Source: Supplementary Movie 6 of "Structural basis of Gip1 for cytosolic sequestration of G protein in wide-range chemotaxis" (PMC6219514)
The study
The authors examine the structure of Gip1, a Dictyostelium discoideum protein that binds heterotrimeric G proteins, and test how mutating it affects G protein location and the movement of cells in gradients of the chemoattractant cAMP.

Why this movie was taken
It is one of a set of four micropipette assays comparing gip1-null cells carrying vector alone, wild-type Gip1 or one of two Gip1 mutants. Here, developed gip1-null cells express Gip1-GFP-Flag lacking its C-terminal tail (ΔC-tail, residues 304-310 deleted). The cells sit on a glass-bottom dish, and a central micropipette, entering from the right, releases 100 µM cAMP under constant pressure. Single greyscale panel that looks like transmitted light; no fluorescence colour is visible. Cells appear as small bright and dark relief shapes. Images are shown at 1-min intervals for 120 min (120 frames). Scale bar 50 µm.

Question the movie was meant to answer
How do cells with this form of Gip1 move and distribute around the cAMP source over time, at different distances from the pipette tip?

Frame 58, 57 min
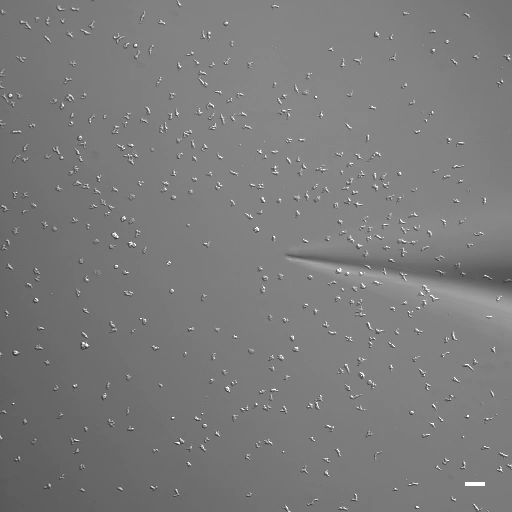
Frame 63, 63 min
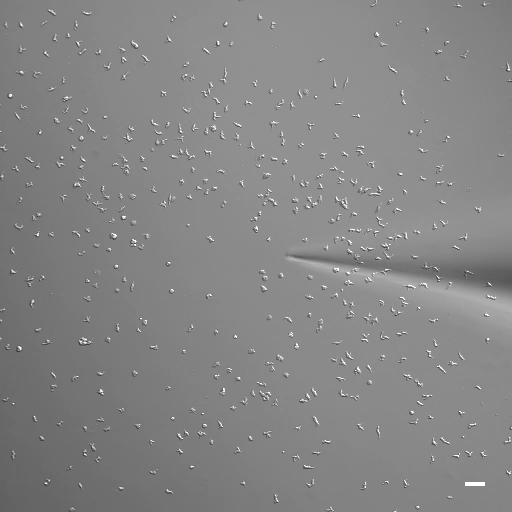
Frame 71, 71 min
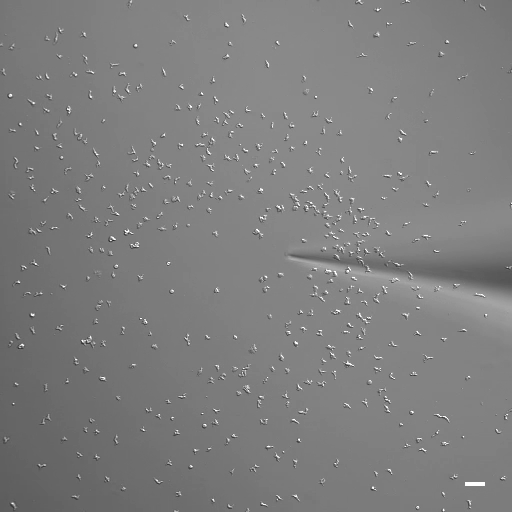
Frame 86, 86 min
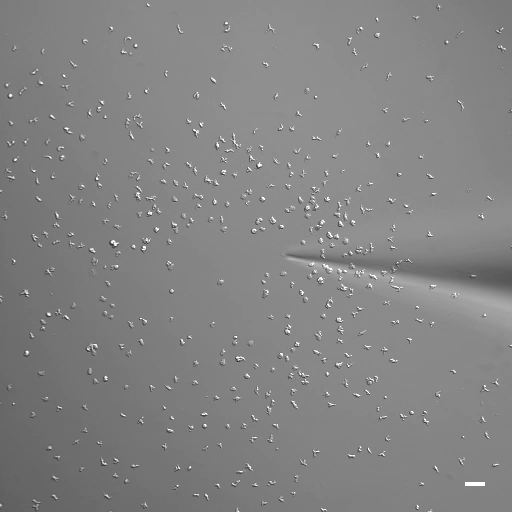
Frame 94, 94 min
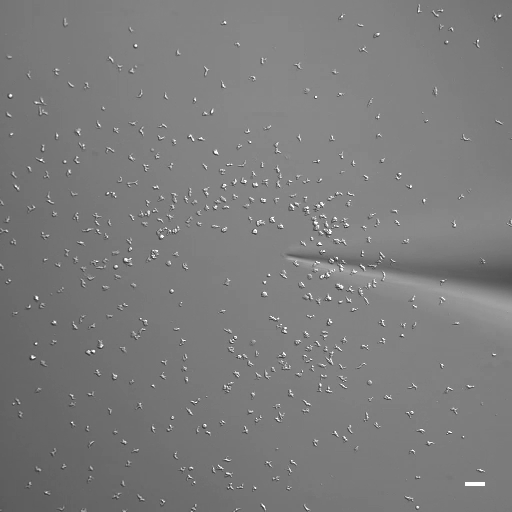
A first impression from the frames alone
Population-wide pause of chemotaxis at about 73-79 min, preceded by an inner advance and followed by recovery. Seen: inner arc cells push closer until about 76 min. Cells beyond 200 µm slow at 73-79 min, almost stop approaching at 76-77 min, and crawl inward again by 80 min, with many cells looking shorter at 79-82 min than at 72-75 min. Established: Dictyostelium cells quickly lose and regain orientation when external cAMP changes, and they can also relay cAMP pulses. Inference: the near-simultaneous timing over hundreds of micrometres argues against a relayed wave, which usually travels at a few hundred µm per minute, though the lag of a minute or two in the outermost cells leaves room for one. A brief fall in outflow would explain why inner cells advanced: lower cAMP would return them to a readable range. If so, the accident is a natural dose-reduction test, showing that ΔC-tail cells stalled near the source can still steer once cAMP drops.

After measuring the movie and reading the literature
Cells pause, perhaps from a blocked cAMP needle
In one recording, cells across the field stopped steering toward the cAMP needle for about five minutes and then resumed; a speck was visible at the needle mouth at the time, so a brief fault in the supply is the likeliest cause, though flow was not recorded.

The cause cannot be tested here: the file has no record of outflow, and the event happened once. The pause itself is real. Of 248 cells followed from frame 70 to 84 and starting beyond 200 µm, 186 approached less at 76-80 than at 70-74. Of 157 clear movers, 133 lost more than half their approach, against 45-68 of 157-190 in four control windows, and 118 of 157 then sped up again. Beyond 275 µm mean inward speed went from 3.5 to 0.65 and back to 2.6 µm/min. Total speed fell less, to about 60% at 77-79, so steering failed more than crawling. The image did not shift or lose focus, and shapes kept changing.

The fall has no measurable lag with distance, -0.11 ± 0.13 min per 100 µm, and recovery is if anything earlier outside, -0.41 ± 0.21. This disfavours a slow outward relay wave; a fast one or one from outside remains possible. The vector, wild-type and D208A movies, 0 of 3, show nothing comparable.

At the pipette, a small body sits in the mouth at 69-78 and between 78 and 79 the picture jumps to a ring just outside. Steering returns at 80-81. I infer a brief blockage, about 60% likely, or some other fall in outflow. Two results count against it. Six of eight large tip changes came without a pause. And simple diffusion predicts that inner cells lose and regain the gradient first, which the cells do not show. The first can be met only by assuming that not every speck blocks the flow. Part of the second has a known answer: Dictyostelium stops steering when cAMP falls over time, even in a gradient (PMC4272253). Outer-first recovery remains unexplained, and keeps a cAMP surge alive as a rival.

The inner advance is small. Cells at 75-145 µm moved in at 2.45 ± 0.59 µm/min at 71-74, faster than in any of 28 earlier windows from frame 40, but 8 later windows match it without a known dose drop. Only 14 inner cells could be followed throughout. This cannot serve as a dose-reduction test, and the paper's own dose response already shows better responses at lower cAMP.

The paper's Fig. 7 pools time, and no passage I found mentions the pause. The ATTO 633 channel named in the Methods, if kept, would show whether the source failed. Until then this is a likely experimental accident, useful as a caution about pooling this recording.

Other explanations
1) Surge, not fall, of cAMP, about 12%. For: outer cells recover first, inner cells stay stalled to about 90. Against: inner cells advanced first, and the tip body moves out at the end of the pause, not the start. A fall with overshoot on release reconciles both.
2) Relayed or outside cAMP wave, about 10%. For: developed cells relay; the Methods for this assay mention no caffeine. Against: fall slope -0.11 ± 0.13 min/100 µm, so an outward wave below roughly 670 µm/min is disfavoured at 2 SE (calculated); no repetition. A fast or plane wave from outside is not excluded at 1-min sampling.
3) Pressure interruption or adjustment without blockage: counted within the 70% for falling outflow, about 10%; same expected cell behaviour.
4) Other whole-dish disturbance (temperature, mechanical, light), about 5%; untested.
5) Uneven frame spacing, about 2%: shapes decorrelate almost normally, and inward speed falls far more than total speed. Step 79-80 alone stays doubtful.
6) Focus, stage shift or tracking error, about 1%.

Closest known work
Nearest: PMC4272253 (opened by keyword). Same: Dictyostelium loses direction while cAMP falls and steers again when it rises. Differs: controlled microfluidics, measured gradients, no Gip1 mutant. What is left as new: only an unplanned, unmeasured instance in one ΔC-tail recording.
PMC6219514 (source, opened by keyword): its dose response already shows ΔC-tail cells respond better at lower cAMP.
PMC8369479 (opened by keyword): review; gip1-null cells lose chemotaxis especially at high cAMP.
PMC9630474 (opened by keyword): concentration-dependent adaptation; related mechanism only.
PMC8362602: search opening only, not opened.
One search on pipette clogging returned no such report.

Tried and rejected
First segmentation merged cells and pipette; replaced. Elongation by band was too noisy. Drift, focus and frame-spacing artefacts tested and disfavoured. Outward lag looked for, not found. A one-template tip-position fit failed as the tip changed; replaced by pictures and three-template correlation. The idea that any tip change stops the cells failed: 6 of 8 large changes had no pause. Regression to the mean was checked with four control windows.

